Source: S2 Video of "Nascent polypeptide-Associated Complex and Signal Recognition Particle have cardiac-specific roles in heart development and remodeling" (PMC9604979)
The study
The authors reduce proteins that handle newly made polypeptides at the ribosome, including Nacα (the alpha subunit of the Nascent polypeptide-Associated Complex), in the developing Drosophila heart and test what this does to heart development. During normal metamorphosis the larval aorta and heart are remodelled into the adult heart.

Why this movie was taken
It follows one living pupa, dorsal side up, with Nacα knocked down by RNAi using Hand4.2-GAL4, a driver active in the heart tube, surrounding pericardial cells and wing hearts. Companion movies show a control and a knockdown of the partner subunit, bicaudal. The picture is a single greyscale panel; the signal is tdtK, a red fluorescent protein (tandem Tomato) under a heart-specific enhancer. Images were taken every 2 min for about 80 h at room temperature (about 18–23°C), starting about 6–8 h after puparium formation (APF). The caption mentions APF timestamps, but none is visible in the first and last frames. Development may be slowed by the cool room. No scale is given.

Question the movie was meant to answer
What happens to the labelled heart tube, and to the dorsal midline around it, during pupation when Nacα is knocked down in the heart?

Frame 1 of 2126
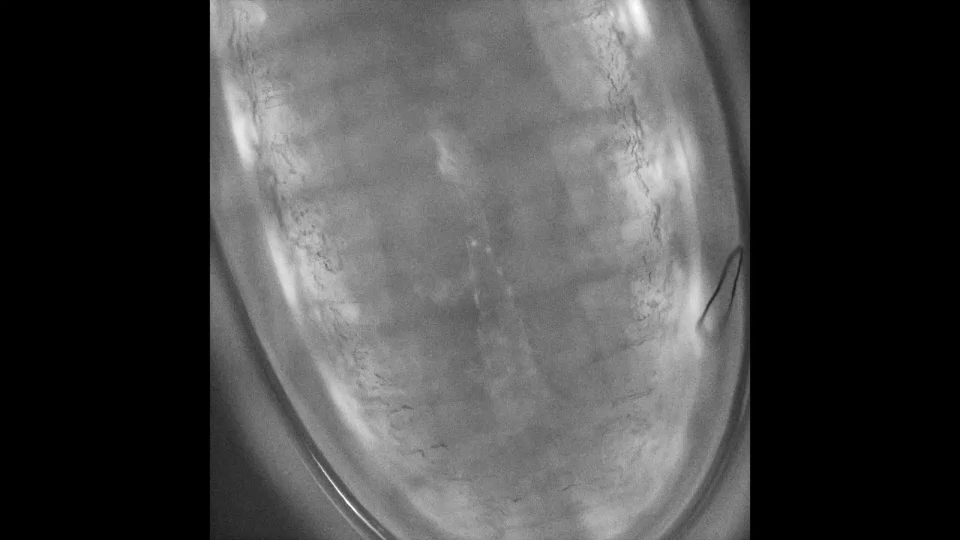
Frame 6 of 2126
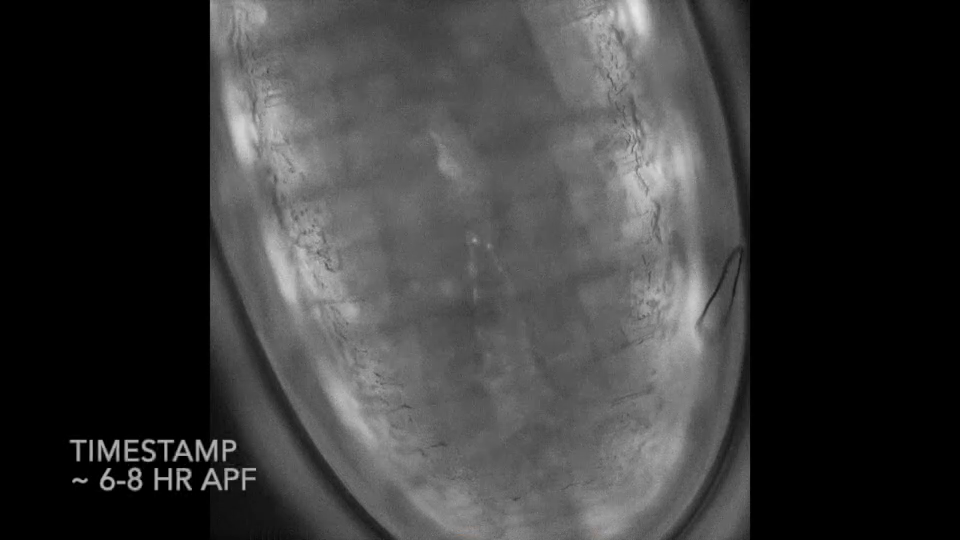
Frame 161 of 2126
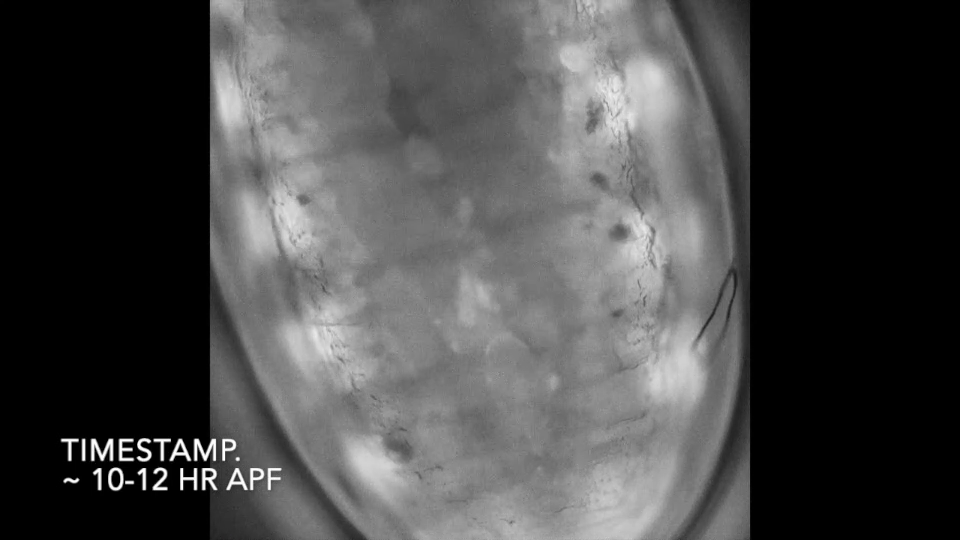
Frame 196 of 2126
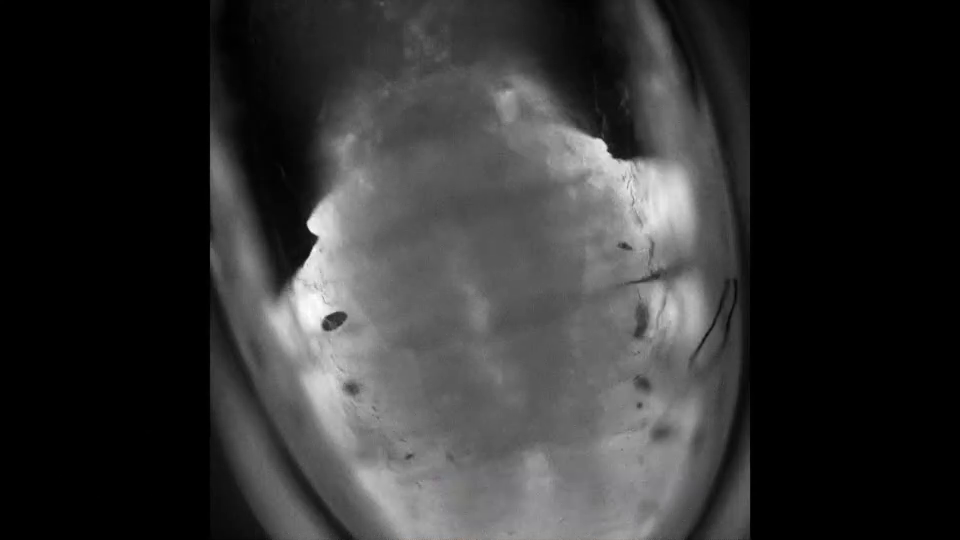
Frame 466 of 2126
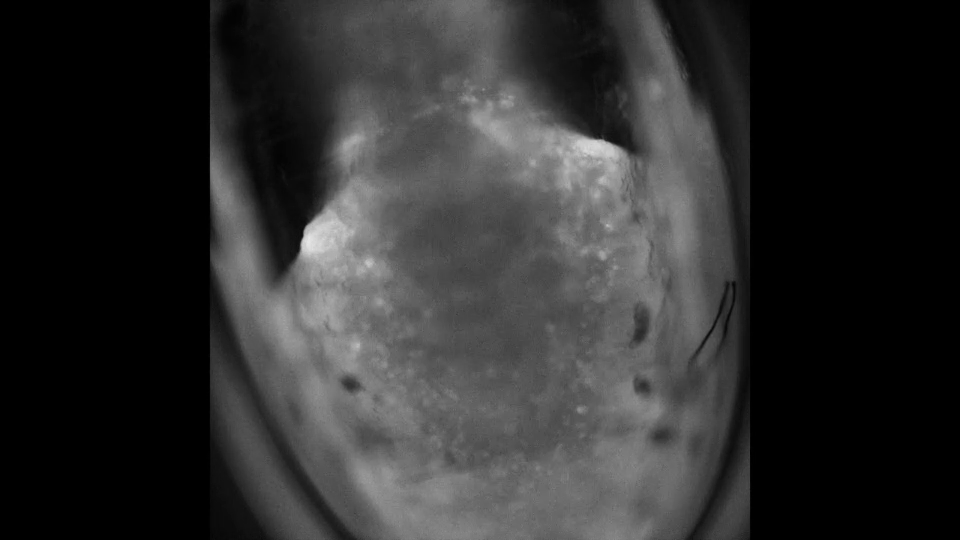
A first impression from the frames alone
The probable aorta is lost along with the larval heart walls, hours before ecdysis. Frames: the walls and forward patch are present at frames 1 and 6 and absent at frame 61, and no paired tube returns by frame 2126. Established knowledge: most of the larval heart chamber normally dies, but the posterior aorta survives and is reprogrammed. Losing both compartments at about the same time does not look like an enlarged version of normal regional death. Inference: Nacα-depleted cardiomyocytes may already be failing before remodelling, or the ecdysone response may trigger a loss that ignores anterior-posterior identity. Reporter shutdown or a change in depth could look the same.

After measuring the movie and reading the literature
Fly heart glow fades early; aorta loss unproven
In one fly pupa with Nacα knocked down in the heart, the glowing larval heart fades from view about four hours before the pupal moult, but the paper's dissections of other such pupae still show a heart tube and aorta about a day after pupariation, so the fading does not show that the aorta has been destroyed.

Limits first: there is one pupa per genotype and one widefield plane. Depth, cell death and reporter level cannot be tested here, and tracking the presumed valve puncta failed.

During metamorphosis the rear larval heart dies while the aorta is rebuilt into the adult heart. The first reader saw both disappear by frame 61 in a Nacα-knockdown pupa and inferred that the aorta is lost along with the heart.

The fading is real. The forward patch falls from 2136 px at frame 5 to 485 at 33 and none at 61, about 4 h before ecdysis near frame 165. The one control keeps a bright heart until just before its ecdysis at 197; the one bicaudal pupa blurs early. Whole-field defocus and bleaching do not explain it. By eye the rear walls break up before the patch goes, but the wall measurement supports this only weakly.

Destruction of the aorta does not follow. The last fading coincides with the largest tissue jump of frames 1-77. The patch may not be aortic wall: in the control a similar blob slides back and leaves the anterior field before ecdysis, although the valve edge used as reference is noisy. A midline streak appears later, passing the ridge test in 5 of 5 frames at 193-209 against 0 of 41 at 1-161. That contrast needs care: the same test misses the heart in 0 of 6 early frames when it is visible, the streak lasts about 40 min, and bicaudal shows none in 0 of 7 settled frames. Gut or fat is possible.

The strongest evidence is the paper's own. Phalloidin shows a narrow, disorganised aorta and heart in Nacα-knockdown pupae at 24-28 h (S1B) and a tube at 26-28 h (Fig 3E); S5B shows another tube, stage not given. Animal numbers are not given and these are other pupae. The text puts disappearance after 20 h. The caption already says RFP declines, especially in the aorta. The nearest outside result, PMC4565115, describes a heart over a moving air bubble, with the anterior tube ventral and out of view near 12 h before it rises again. Whether that happens here is inference.

What is left as new is small: in one knockdown pupa the heart walls dim hours before those of one control. Weak reporter, depth and true early damage remain open. Optical sections with a second reporter, and fixed tissue at 8-14 h, would decide. Loss of the aorta by frame 61, and death that ignores anterior-posterior identity, are not supported.

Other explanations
Rivals may overlap.
1. Both aorta and heart destroyed by frame 61: about 8%. For: both unrecognisable, no lasting tube. Against: staged fixed tubes at 24-28 h in the same knockdown; streak.
2. Real early breakdown of heart walls only: about 30%. For: fragmentation by eye, control intact, no global defocus. Against: weak wall measurement; Fig 1E middle still shows a posterior heart at 14-20 h; one pupa.
3. tdtK shutdown or dilution: about 25%. For: captions describe RFP decline even in controls. Against: a stable protein is unlikely to vanish in about 1 h. Not tested.
4. Bleaching or global defocus: under 5%. Against: brightness rises 102 to 121 over frames 5-149, sharpness flat.
5. Forward patch is gut or mobile material, not aorta: about 40%. For: in the control (19 frames) its distance to the heart's front edge ranges about 63-134 px and it later slides back about 50 px. Against: on the heart axis and joined to thin labelled strands; valve edge is noisy (SD 13.7 px against 15.4 for the patch), so independent motion is not proved.
6. Streak is gut or a fat seam: about 35%. For: paired blobs follow from 221; absent in bic. Against: similar in position and timing to the control streak.

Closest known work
Nearest: PMC9604979 (source, opened): same knockdown; RFP decline especially in the aorta, tube still present at 24-28 h, loss after 20 h. Left as new: only the earlier dimming of the heart walls in one Nacα pupa relative to one control.
PMC4565115 (opened): optical coherence microscopy; bubble beneath heart, anterior tube out of view near 12 h APF then rising, A6-A8 eliminated by about 32 h. Same kind of temporary invisibility; different genotype and method.
PMC10744189 (opened by passages): posterior heart histolysed, aorta becomes adult heart.
PMC10474126 (opened by passages): Nacα loss kills larval fat body; different tissue.
PMC2659431 (not opened, search listing): bicaudal needed for cell survival, cell line.

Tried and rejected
Rejected on data: global defocus and bleaching. Withdrawn after testing: persistence of the same valve puncta to frame 113 (8-frame matching; 4-frame linking failed in a check, null tracks lasted longer); return of the streak in bic (0 of 7 frames). Weakened: measured posterior-first order. Limited: streak score misses the heart at main frames 1-21 and passes only 6 of 16 posterior control frames at 1-61, though 15 of 16 anterior ones. Kymograph posterior third is contaminated by muscle and fat. Puncta counts did not exceed flanks. "Artefact" is my best class, but the depth cause itself is not shown. Lead not opened: Monier 2005.

